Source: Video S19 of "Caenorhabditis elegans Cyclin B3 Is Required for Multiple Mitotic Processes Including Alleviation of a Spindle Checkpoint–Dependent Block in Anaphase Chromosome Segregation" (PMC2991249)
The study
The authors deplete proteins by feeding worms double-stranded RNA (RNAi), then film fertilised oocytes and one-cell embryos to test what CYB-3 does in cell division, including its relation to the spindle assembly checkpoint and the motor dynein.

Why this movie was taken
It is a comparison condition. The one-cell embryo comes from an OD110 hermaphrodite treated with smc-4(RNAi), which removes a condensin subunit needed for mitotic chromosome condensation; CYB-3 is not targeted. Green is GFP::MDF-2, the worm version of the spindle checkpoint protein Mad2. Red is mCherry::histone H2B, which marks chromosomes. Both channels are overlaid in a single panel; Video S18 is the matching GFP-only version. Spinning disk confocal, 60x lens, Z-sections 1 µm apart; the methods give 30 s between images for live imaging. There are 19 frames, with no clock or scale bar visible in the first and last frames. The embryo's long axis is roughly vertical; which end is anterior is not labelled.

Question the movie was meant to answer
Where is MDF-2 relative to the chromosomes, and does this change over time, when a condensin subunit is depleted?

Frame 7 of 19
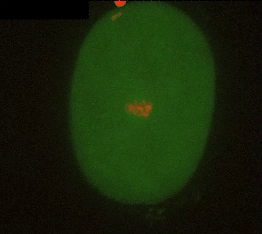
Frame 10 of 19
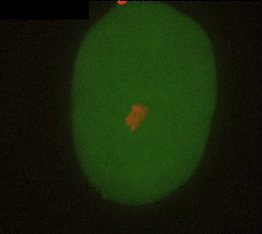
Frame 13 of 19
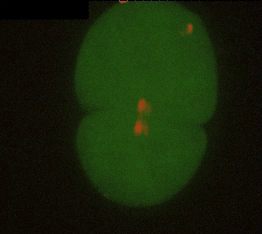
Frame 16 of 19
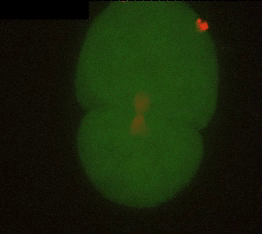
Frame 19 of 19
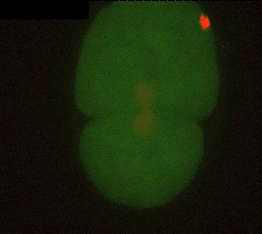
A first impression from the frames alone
The inner polar body appears to travel from one flank to the other around anaphase, suggesting whole-embryo rotation about the long axis. Seen: from frames 6 to 9 an inner H2B body slides outward to one anterior flank. No inner body is visible in frames 10-12. One then appears inside the opposite flank in frame 13, moves outward to the edge by frames 14-15 and stays there to frame 19. Meanwhile the outer body hardly moves sideways until it leaves the cropped view. Known: the second polar body is carried by the embryo surface, the first can be held by the eggshell, and the one-cell embryo makes a chiral cortical rotation around anaphase. Inference: both visible legs fit one continuous circuit that crosses out of the focal plane, and it stops as the furrow settles. The rotation would then survive condensin depletion and failed segregation. The apparent sweep is nearly half the circumference, which may be larger than usual. The notes do not explain this change of side. The rival reading is two separate bodies seen at different focal depths.

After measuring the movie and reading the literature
Polar body changes sides at first anaphase
A small discarded packet of maternal DNA on the worm embryo changes sides as the first division begins, in this embryo and three of four others where it could be followed (two of them controls), most likely because the embryo's surface turns about its long axis, a normal movement already described by others.

What cannot be tested comes first: there are no Z-stacks and no independent marker of rotation, so that one body made the whole trip, and that the surface carried it, are inferences. A search for the body mid-crossing in S15 came out negative (frame 12), and the same search was not valid in S13.

What is seen is firm. In the main movie the inner polar body lies at upper left in frames 6-9 and at upper right from frame 13, staying at the edge to frame 19, while the outer body moves only with the outline. The first reader called frames 10-12 empty. Faint spots at frames 10 and 12 (z 5.7 and 6.6) fall in order between the two legs. They beat everything else in their own frames, but noise peaks of 5.6-5.9 occur in the blockier frames 1-3, so they support a crossing without proving it.

The change of side falls at anaphase onset and early furrowing. It recurs in 3 of 4 other testable movies. In control S15 a recognisable pair leaves one flank, is absent for a frame, and a pair appears on the other flank. In smc-4 embryo S13 the body is lost for three frames and regained on the other side. In control S21 it moves past the outer body in plain view. In smc-4 embryo S23 it only leaves view and does not return. S17 has no inner body.

The best explanation, about 85%, is the known rotation of the one-cell embryo, or its cortex, about the long axis, with the second polar body on the surface and the first held by the eggshell; the attachment is established knowledge, not measured here. Two bodies at different depths remain possible, about 8%. Polar bodies also move somewhat on their own: in S13 one later slides to the outer body, and in S15 the pair separates. Cortex versus whole cell, handedness and true angle are open, so the suggestion of an unusually large sweep is not supported.

The source paper does not report this. Figure 5A crops the polar bodies out, Figures 2, 3 and 4 measure other things, and Figure S4 shows a shift in a control without comment. The nearest opened paper, PMC7394549, already describes whole-cell rotation before P0 cytokinesis and credits Schonegg et al. 2014, which I could not open. What is left is that it happens in two condensin-depleted embryos, an expected result. The finding is real, ordinary and of low interest.

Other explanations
Two separate bodies coming into focus in turn, about 8%. For: f11 empty in main, f12 empty in S15, speck at right in f9. Against: never two bright inner bodies in one frame in main, the faint ordered spots, the same one-for-one swap at the same stage in S15 and S13, and continuous movement in S21.
Polar body moving by itself under the eggshell, about 5%. For: in S13 it later slides to the outer body, f23-27, and in S15 the satellite and main body separate by f17-19, so polar bodies are not rigidly tied to the surface. Against: the fast part begins with anaphase in main, S15, S13 and S21.
Focus or stage drift alone, about 2%. Against: outline and outer body shift only about 5-8 px while the body shifts about 100 px.
Effect of condensin loss, under 1%. Against: 2 of 2 testable controls opened do it.

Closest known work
Nearest opened: PMC7394549. It reports net-rotating flows in dividing P0, both halves moving the same way and resembling whole-embryo rotation, and a whole-cell rotation before P0 cytokinesis, credited to Schonegg et al. 2014 and Singh et al. 2019. Same: stage and movement. Different: cortical flow measurement, no condensin depletion in the passages read.
PMC6803361 (opened): rotational cortical flow just before ring formation, stronger under compression; cites whole-embryo rotation. Different: NMY-2 tracking under controlled load.
PMC4269833 (opened): separates its earlier counter-rotating flow from the 'chiral whole-cell rotation of the zygote during cell division' of Schonegg 2014.
PMC11194556 (opened): only its reference list matched (Schonegg 2014; Zaatri 2021 on anaphase chiral cortical rotation).
PMC5104503 (opened): passages read do not cover this rotation.
Schonegg 2014 and Zaatri 2021 were not opened, so angles were not compared. Left as new: only that it occurs in 2 smc-4(RNAi) embryos.

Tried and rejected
Larger-than-usual rotation: visible sweep about 135 degrees from f9 to f14, but pad flattening, an unknown starting face and no stack make it unmeasurable. Handedness: with anterior up, main and S21 run left to right, S15 and S13 right to left; the face crossed is unknown, so nothing follows. Faint crossing spots in other movies: not found in S15 f12; detector not valid in S13 or S23, where masks failed or neighbours merged. S21 axis fit merged neighbours (332 px), fractions discarded. A fixed faint spot in S23 (254,86, f16-25) is not a returning body. Condensin-with-rotation search gave nothing relevant.

